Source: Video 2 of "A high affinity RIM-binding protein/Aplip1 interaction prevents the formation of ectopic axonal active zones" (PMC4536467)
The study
Active zones are the presynaptic sites where synaptic vesicles release transmitter. Their scaffold contains RIM-binding protein (RBP) and Bruchpilot (BRP), which must travel down long axons first. The authors ask which adaptors link these proteins to motors, using live imaging, binding assays, crystal structures and mutants.

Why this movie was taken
A yeast two-hybrid screen with RBP as bait recovered Aplip1, the fly JIP1 homologue and a kinesin adaptor, so the two were filmed together. Intact, anaesthetised third-instar larva, not an aplip1 mutant; the OK6-Gal4 driver (motor neurons) expresses Aplip1-GFP and RBP-cherry. Axons were imaged by confocal just after leaving the ventral nerve cord. Single merged panel: green should be Aplip1-GFP, red RBP-cherry (colours inferred from the tags), overlap yellow/orange. The white V is an arrowhead added by the authors. 0.6 s per frame, 102 frames, about 1 min. No scale bar; which end faces the cell body is not marked.

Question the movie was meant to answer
How do the Aplip1-GFP and RBP-cherry signals behave in the axon over time, and how do they relate to each other?

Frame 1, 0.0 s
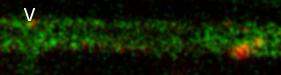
Motor neurons make active zone scaffold proteins in the cell body, far from the terminals that use them, so RBP must travel the axon along microtubules, with kinesin carrying cargo outward and dynein carrying it back. Aplip1 binds kinesin light chain and, in the yeast screen, RBP, so it could couple scaffold packets to the motor. If it does so in living axons, the two proteins should share spots and move together; chance overlap should break up as the spots move.

At the start, Aplip1-GFP fills the axons as a grainy, continuous haze, suggesting that much of the overexpressed adaptor is soluble or on carriers too small to resolve. RBP-cherry is instead concentrated in a few spots, as expected of a scaffold protein packaged for transport. The largest, at the axon edge, is dominated by RBP with some Aplip1 signal along its margin. A smaller spot beside it carries both proteins, slightly offset, perhaps because it moved between channel exposures. A faint spot beneath the authors' arrowhead also carries both and is probably the packet to follow. Within such a dense Aplip1 background, overlap alone is weak evidence of binding, and one frame cannot show which spots are moving or which way is outward.

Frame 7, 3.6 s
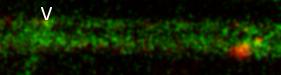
The marked packet appears to pause, then start a run along the axon, as expected when a motor engages cargo. For the first second or so it stays near its starting place. From about 1.8 s it advances along the axon edge toward the large RBP cluster, covering roughly that cluster's width by 3.6 s. Soluble protein would spread rather than travel as a spot, so active transport is likely, though which motor is pulling is unknown.

Aplip1 and RBP overlap at the start and again in the packet at 3.0 and 3.6 s. The RBP that seems to trail it is a second RBP-rich spot, which stays at the starting place as the packet pulls away. Shared cargo is plausible after so short a run but not yet secure.

Farther ahead along the same edge, a small unmarked RBP-rich spot also creeps the same way, by nearly half a large-cluster width, with Aplip1 hard to separate from the haze. The large cluster and its smaller neighbour hold their positions, so they may be paused, tethered or perhaps overexpression aggregates.

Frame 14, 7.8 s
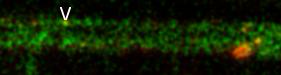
The marked packet is travelling in bouts, as motor-driven cargo often does. It stays put until about 4.8 s, advances by 6.0 s, creeps until 7.2 s, then jumps forward by 7.8 s. Every clear step goes the same way, and the net advance is again about one large-cluster width. Pauses like these could reflect motor detachment, obstacles or brief opposing pulls, which the movie cannot separate.

RBP stays with Aplip1 through the pauses and steps. The balance flickers, with RBP stronger at 6.0 and 7.2 s and Aplip1 at 6.6 and 7.8 s, but neither protein consistently leads. This makes a shared carrier more convincing, though not direct binding.

Other RBP cargo moves too. The unmarked spot ahead travels the same way, merges with a small stationary spot across from the large cluster, and begins to emerge beyond it by 7.8 s. On the large cluster's side of the axon, a faint RBP spot runs the opposite way by about one large-cluster width, with no Aplip1 resolvable above the haze, so transport here is bidirectional. The RBP-rich spot left behind, the large cluster and its neighbour stay put.

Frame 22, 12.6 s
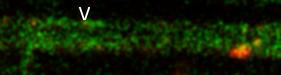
The marked packet keeps moving the same way but in shorter steps, gaining about one large-cluster width in 4.8 s. It advances until 9.6 s, stalls until 10.8 s with at most a slight slip back, then resumes by 12.0 s. A motor that detaches and re-engages, or briefly opposing motors, could give this pattern. The repeated same-way advance favours motor-driven transport over diffusion.

RBP remains with the packet throughout, and Aplip1 accompanies it through the stall, supporting a shared carrier. RBP lies slightly ahead at 9.6 s, whereas Aplip1 appears ahead at 12.0 s, probably because an Aplip1-rich spot with no distinct RBP lies just in front from 11.4 s. By 12.6 s the packet is dim, so co-transport is less certain here.

The unmarked spot draws clear of the stationary spot it passed and advances about half a large-cluster width, now with Aplip1 overlapping its RBP, so the marked packet is not the only mobile cargo. The faint opposite-going RBP spot is lost after 8.4 s. The trailing RBP-rich spot, the large cluster and its neighbour show no sustained travel.

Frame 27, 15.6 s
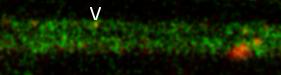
The marked packet continues its same-way, stop-and-go transport, but more slowly, gaining only about half a large-cluster width in 3 s. It nearly disappears into the Aplip1 haze at 13.2 s, reappears farther along by 13.8 s, holds or slips back slightly at 14.4 s, then creeps forward through 15.6 s. The motor may be making short runs between pauses, although the arrowhead helps bridge the faint frame.

Aplip1 and RBP are again clear in one compact spot from 14.4 to 15.6 s, easing the doubt at 12.6 s and supporting a shared carrier. RBP dominates at 13.8 s and Aplip1 at 14.4 s, but the stationary spot beside the large cluster shows similar changes in balance, so low signal or small focus shifts are likelier causes than rapid unbinding and rebinding.

That spot and the large cluster stay in place, while the trailing RBP-rich spot wavers without net travel.

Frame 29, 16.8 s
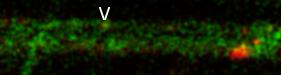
The marked packet has picked up speed into a short, continuous run, advancing by a similar step in each frame. It gains nearly half a large-cluster width in 1.2 s, about what the previous 3 s yielded. Two even steps without a pause or slip fit a motor staying engaged with its microtubule, although so brief a stretch cannot identify the motor.

Aplip1 and RBP make both steps together, strengthening the case for a shared carrier. RBP is stronger and slightly ahead at 16.2 s, while Aplip1 dominates the dimmer packet at 16.8 s, again without a consistent leader. The stationary spot beside the large cluster swings from mixed to RBP-rich meanwhile, and an Aplip1-filled side process becomes clearer, probably through a focus shift, so the packet's changing balance need not mean adaptor loss.

The trailing RBP-rich spot fades, and weak signal appears farther back; this may be reverse movement, but its identity is uncertain. The large cluster and its neighbour stay put.

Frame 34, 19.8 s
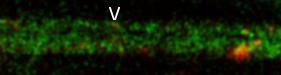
The marked packet keeps travelling the same way but slows and then pauses, gaining only about half a large-cluster width in 3 s. It makes small advances until about 19.2 s, then holds or slips back slightly by 19.8 s. The even run at 16.8 s was therefore brief, and the motor is probably again making short runs between stalls, although the dim packet makes individual steps uncertain.

Aplip1 and RBP share the packet at 17.4 s, nearly merge with the haze at 18.0 and 18.6 s, then overlap weakly again farther along. This fits continued co-transport, but the arrowhead helps bridge the gap. The stationary large cluster also becomes more mixed at 18.6 and 19.8 s while the side process fades, so focus shifts or noise could explain the packet's changing balance.

The unmarked packet that passed the stationary spot has also paused, just beyond the large cluster, where Aplip1 and RBP overlap. The trailing RBP-rich spot, which slipped backward around 17 s, settles there. RBP-rich patches at the opposite edge have held the same places since the start, so some RBP in this axon is parked rather than in transit.

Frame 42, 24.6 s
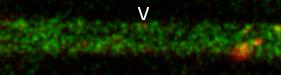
The marked packet leaves its pause and settles into a steadier, longer run, advancing about one and a half large-cluster widths in 4.8 s, clearly faster than over the preceding 3 s. It progresses the same way at nearly every time point, with no obvious stall or reversal, which suggests that its motors stay engaged or re-engage too quickly to resolve.

Aplip1 and RBP overlap clearly at 21.6 and 22.2 s, well along the path, strengthening the case for a shared carrier after the earlier near-disappearance. The packet looks RBP-rich at 20.4 s, mainly Aplip1 at 22.8 s and weakly RBP-rich at 24.6 s. Such reversible changes in a dim spot probably reflect noise or focus rather than repeated adaptor loss.

The unmarked packet beyond the large cluster ends its own pause of about 6 s. It restarts by 23.4 s and reaches the edge of the view by 24.6 s, carrying clear RBP and Aplip1. Two packets have now paused and resumed in the same direction with both proteins, which makes chance overlap less likely. The large cluster, its neighbour and the RBP-rich patches at the opposite edge stay put.

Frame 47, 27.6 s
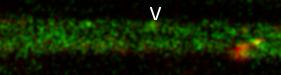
The marked packet keeps moving the same way but slows again, gaining little more than half a large-cluster width in 3 s, under two-thirds of its preceding rate. It advances in small steps until 27.0 s, then the Aplip1 signal sits slightly behind at 27.6 s, from a brief slip back or nearby haze. The motor is probably still making short runs between pauses.

Aplip1 and RBP overlap only weakly: RBP is blurred into Aplip1 at 25.2 s, both share a small spot at 27.0 s, and Aplip1 dominates at 27.6 s. The stationary spot beside the large cluster also turns Aplip1-rich at 25.8 and 27.6 s without moving, so this probably does not signal RBP loss. With the packet so dim, this interval adds little proof of co-transport.

A faint RBP-rich spot toward the opposite axon edge fades and reappears in the same place, consistent with a paused RBP pool. The large cluster also stays put.

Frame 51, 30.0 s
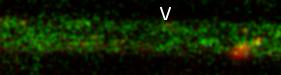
The marked packet moves on in small, nearly equal steps, gaining about half a large-cluster width between 28.2 and 30.0 s with no clear pause or slip back. That approaches its pace in the longer run before 24.6 s, so the motors probably stay engaged or rebind quickly, although so dim a spot makes each step uncertain.

RBP and Aplip1 blend in the packet at 28.8 and 29.4 s, in keeping with a shared carrier; it is faintly RBP-rich at 28.2 and 30.0 s. The stationary spot beside the large cluster also turns RBP-rich at 28.2 s and mixed again at 28.8 s, so focus or noise probably explains the swing. Aplip1 signal lingers behind the advancing packet, so the apparent slip back at 27.6 s was more likely nearby haze.

Far behind, along the same edge, a weak RBP-rich spot recurs and may creep the same way, but its shift is too small to call transport. The large cluster stays put.

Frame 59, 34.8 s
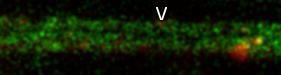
The marked packet stops advancing and slips back, its clearest reversal so far. It holds near its farthest point at 30.6 s, appears to retreat by 31.8 s, and is farther back by 32.4 s. It then stays near there through 34.8 s, losing roughly a quarter of a large-cluster width. A brief pull by an opposing motor could do this, as could detachment followed by drift or recoil; so short a slip cannot tell them apart.

Aplip1 and RBP overlap at 30.6 s, the packet is RBP-rich at 32.4 s, and both overlap clearly again at 33.6 s, in the middle of the stall. Aplip1 then becomes hard to see, with only faint RBP at 34.8 s. Adaptor lost for good at the reversal would not reappear a second later, so haze or focus more likely hides it, and the large cluster's balance also changes without movement.

The weak RBP-rich spot far behind wavers without net travel, so the earlier suggestion that it was creeping forward is not supported. The large cluster and its neighbour stay put, so the packet's reversal is not drift of the whole axon.

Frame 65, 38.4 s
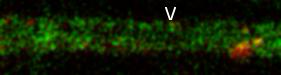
The marked packet ends its stall and resumes travel in its original direction, so the setback at 30.6–34.8 s was temporary. It stays near the same place until 36.6 s, then advances through 38.4 s, gaining about half a large-cluster width in 1.8 s, more than the slip had cost. A motor re-engaging its microtubule, or an opposing motor letting go, would fit; the movie cannot distinguish them.

RBP is faint with little distinct Aplip1 during the rest of the pause and almost disappears at 36.0 s, but both overlap at 37.2 and 37.8 s as the packet restarts. Aplip1's return could mean adaptor rebinding, but a stationary spot across the axon from the large cluster turns RBP-rich at 37.2 s and mixed again by 38.4 s. Focus or noise is therefore likelier.

Far behind, the RBP-rich spot lies nearly half a large-cluster width farther forward at 38.4 s, a single step too brief to call transport. The large cluster and its neighbour stay put.

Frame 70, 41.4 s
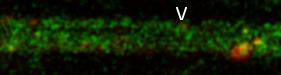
The marked packet sustains the run it resumed after its setback, with no clear stall or slip back. It advances in small, uneven steps along the same axon edge, gaining slightly more than half a large-cluster width in 3 s, somewhat slower than during the restart. Its motors probably stay engaged or rebind quickly, so the earlier reversal did not lastingly redirect the cargo.

Aplip1 and RBP overlap in the packet from 39.6 to 40.8 s as it advances, adding support for a shared carrier. RBP dominates at 39.0 s, Aplip1 is stronger at 40.8 s, and faint RBP lies slightly ahead at 41.4 s. The stationary spot across from the large cluster also changes from RBP-rich at 40.2 s to Aplip1-rich at 41.4 s, so noise or focus remains the likelier cause.

The RBP-rich spot far behind only wavers, so its slight forward shift at 38.4 s was not the start of a run. The large cluster and its neighbour stay put.

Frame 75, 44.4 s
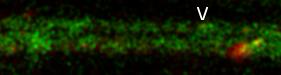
The marked packet speeds up within the run it resumed after its setback, gaining about one large-cluster width in 3 s, nearly twice the preceding pace. It takes smaller steps until 42.6 s, makes its two largest by 43.8 s, then eases again, with no stall or slip back. Motors that stay engaged, or a weakening of opposing pull, would fit, but the movie cannot distinguish them.

Aplip1 and RBP overlap at 43.2 and 43.8 s, during the fastest travel, which is good support for a shared carrier because chance overlap should break up there. RBP is stronger at 42.6 s and Aplip1 at 44.4 s, while the stationary spot across from the large cluster also swings from Aplip1-rich to RBP-rich, so noise or focus still explains the balance best.

Far behind, the RBP-rich spot moves slightly backward and outward, probably with a small axon or focus shift rather than transport. The large cluster and its neighbour change shape slightly but do not travel.

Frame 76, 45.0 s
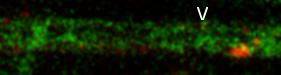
The marked packet barely moves in this 0.6 s, so the faster travel before 43.8 s has eased into at least a momentary hold. A motor that briefly lets go or meets an obstacle would do this, but one time point cannot tell a true pause from a slow step.

Aplip1 and RBP are both faint in the packet, with weak overlapping signal beneath the arrowhead, so this adds little evidence for or against a shared carrier. The stationary spot across from the large cluster turns from Aplip1-rich to RBP-rich without moving, and the Aplip1-filled side process reappears far behind, so a small focus shift is probably altering the balance again.

The RBP-rich spot far behind lies slightly farther back once more. Slow reverse transport is possible, but with focus changing this remains a guess. The large cluster stays put.

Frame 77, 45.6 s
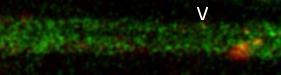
The marked packet stays where it was for a second 0.6 s step, so the easing at 45.0 s now looks like a short pause, similar to those that broke up its earlier runs. The motors may have let go, met an obstacle or been balanced by opposing ones, and the movie cannot tell these apart. The packet neither slips back nor drifts, which fits a carrier still held on its track, although 0.6 s is brief.

Weak Aplip1 and RBP still overlap beneath the arrowhead, which is compatible with a shared carrier but adds little while the packet is still. The stationary spot across from the large cluster turns from RBP-rich to mixed, and the Aplip1-filled side process fades again, so focus or noise is still shifting the balance.

The RBP-rich spot far behind blurs, and its centre lies slightly farther back again, so slow reverse movement stays possible although the blur makes this step uncertain. The large cluster and its neighbour stay put.

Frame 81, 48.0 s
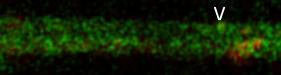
The marked packet ends its pause and starts its fastest run so far. It stays near the same place until 46.8 s, then takes two large steps in its original direction, the second bigger than the first, gaining about three-quarters of a large-cluster width in 1.2 s. A pause of about 2 s followed by an accelerating run fits a motor re-engaging its microtubule or an opposing pull being released, and the movie cannot tell which.

Aplip1 and RBP overlap as the packet waits at 46.2 and 46.8 s and after the first large step at 47.4 s, so both pass from pause into run together, good support for a shared carrier. By 48.0 s Aplip1 dominates and RBP is weak. The large cluster also dims and looks more mixed at 47.4 and 48.0 s, so focus or noise is likelier than RBP loss.

Far behind, the RBP-rich spot keeps slipping backward, about one large-cluster width in all since 42.0 s. Slow reverse transport now looks likelier than focus alone, though the spot is very dim. The large cluster, its neighbour and the spot across from it stay put.

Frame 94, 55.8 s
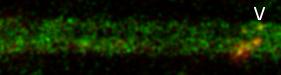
The marked packet passes the stationary spot across from the large cluster and comes out ahead of it, gaining about two large-cluster widths in 7.8 s, always in its original direction. It runs quickly into 49.8 s, slows at 50.4 to 51.6 s while still short of the spot, then speeds up as it crosses it at 52.2 to 53.4 s and separates by 54.6 s. The slow stretch falls before contact and is not far below the packet's average pace, and the unmarked packet crossed the same spot at 6–7 s without slowing, so the stationary cargo is probably not an obstacle. It stays in place, so the two are probably separate carriers, although an exchange of material while they blend cannot be excluded.

Aplip1 dominates the packet at 49.2 s, but RBP is again visible with it at 51.6 s. Beyond the spot, RBP flanks Aplip1 on its leading side at 54.6 s, and the two overlap at 55.8 s. This fits a shared carrier and weakens any suggestion of RBP loss at 48.0 s.

The large cluster and its neighbour do not travel as the packet overtakes the cluster, so cargoes carrying the same two proteins can differ in mobility. Larval segmental nerves bundle many axons [PMC3264548], so the cluster, at the opposite edge, may belong to another axon.

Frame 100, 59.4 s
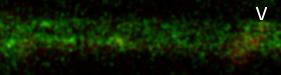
The marked packet has stopped again just beyond the stationary cargoes, gaining almost nothing in 3.6 s. It edges forward until 57.0 s, slips back by about a fifth of a large-cluster width at 57.6 s, and recovers that ground by 58.8 s. The stationary neighbour does not share this movement, so the packet is probably wavering within the axon. A loose tether, or opposing motors in near balance, could cause this, though the shift is close to what so dim a spot can resolve.

Aplip1 and RBP overlap through most of the pause, with Aplip1 dominating at 58.8 s. The packet, the large cluster and its neighbour all blur at 59.4 s while Aplip1 spots sharpen farther back, so a focus shift is likelier than dispersal.

Over nearly a minute the two proteins have repeatedly paused and moved together, supporting co-transport on one carrier. Direct binding, the motor responsible and the outward direction remain unproven here.

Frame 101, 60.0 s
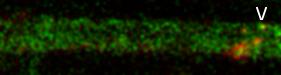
The marked packet stays paused just beyond the stationary cargoes, with no clear advance or slip back in this 0.6 s. It is again a compact spot containing both Aplip1 and RBP, with Aplip1 stronger. The large cluster, its neighbour and the spot across from the cluster sharpen in the same frame at their old positions. That joint recovery supports the earlier reading that the blur at 59.4 s was a focus shift, not dispersal of the cargo.

The packet has therefore held together through this pause, as expected if Aplip1 and RBP sit on one carrier rather than overlapping by chance, though co-movement during its runs remains the stronger evidence. The motors may be detached, blocked or balanced by opposing ones, which the movie cannot separate. The stationary cargoes look richer in RBP than the packet, so a visible share of Aplip1 does not by itself reveal which cargo is moving, and direct binding remains untested here.

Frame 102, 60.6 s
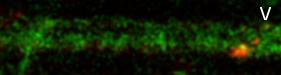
The marked packet probably ends its pause with a step in its original direction, gaining about a quarter of a large-cluster width in 0.6 s. The stationary neighbour and the spot across from the large cluster do not share this advance, so it is not drift of the whole axon. Motors re-engaging, or an opposing pull letting go, would fit, but the movie ends here, so this could be a single step rather than a new run.

Aplip1 and RBP still overlap in the packet after the step, though both are dimmer. The spot across from the cluster also fades, while the large cluster becomes more compact and the Aplip1-filled side process reappears, so a focus shift is likelier than cargo loss.

Over the whole minute, the repeated joint pauses and advances support Aplip1 and RBP sharing a carrier. They do not show that Aplip1 is required for RBP transport, which needs the mutant.

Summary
Motor neurons make scaffold proteins far from their synapses, so RBP must be carried along axonal microtubules by motors, with adaptors such as Aplip1 thought to link cargo to kinesin. Here Aplip1-GFP forms a grainy haze, probably partly soluble adaptor, while RBP-cherry is concentrated in a few spots. The marked packet carries both proteins and travels about twelve large-cluster widths in 60.6 s, with net movement in one direction. It goes in bouts: it pauses, starts by 3.6 s, slows around 17–20 s, runs to 24.6 s, slips back and stalls at 30.6–36.6 s, then resumes. After a short pause at 45–46.8 s it runs fast, slows briefly at 50.4–51.6 s, passes a stationary spot, pauses from about 57 s, and probably steps forward at 60.6 s. Motors that detach and re-engage, or opposing motors, could produce this. A second, unmarked packet moves the same way, passes the same stationary spot at 6–7 s, pauses at 16.8–22.2 s and leaves the view by about 25 s. A faint RBP spot runs the opposite way at about 4–8 s. The large cluster and its neighbours contain both proteins but do not travel.

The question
Partly answered. Aplip1-GFP and RBP-cherry share packets that move along the axon. Averaged over the marked packet's path, Aplip1 at the RBP centre is about twice as bright as at the same places at other times, before and after its long stall. Overlap is visible in travel at 21.6–22.2, 43.2–43.8, 47.4 and 55.8 s. The unmarked packet also carries Aplip1 above the haze after it clears the stationary spot. Chance overlap should break up over such distances, so a shared carrier is the best reading. The limits are that only two packets travel clearly with both proteins, Aplip1 is hard to separate from haze for much of the stall, the arrowhead helps bridge faint frames, and both proteins are overexpressed. The movie does not show direct binding, the motor, outward direction, or whether RBP transport requires Aplip1.

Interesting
1. Cargoes sharing both proteins differ in mobility: the cluster and its neighbours stay put for a minute while two packets pass. They may be tethered, lack active motors or be overexpression aggregates, and the cluster may lie in another axon of the bundle. The immobility is clear, the cause unknown. Longer movies, endogenous tags, single-axon labelling and motor labelling would help.

2. In the large cluster, Aplip1 lies toward the axon interior and RBP toward the edge in most frames. The two channels coincide closely in the small stationary spots nearby, so channel misalignment is an unlikely cause. Adaptor may coat one face of an RBP-rich mass, or a second packet may abut it; haze falling away at the edge could exaggerate the offset. Super-resolution imaging would test this.

3. RBP may move backward with less Aplip1. The faint opposite-going spot at about 4–8 s shows no Aplip1 above the haze, and an RBP-rich spot far behind the packet slips backward at about 42–48 s. Adaptor may be shed from returning cargo, or it may be too dim to see. The first reverse run is clear but single; the lack of Aplip1 is low confidence. Scoring adaptor signal on many forward and reverse runs would test this.

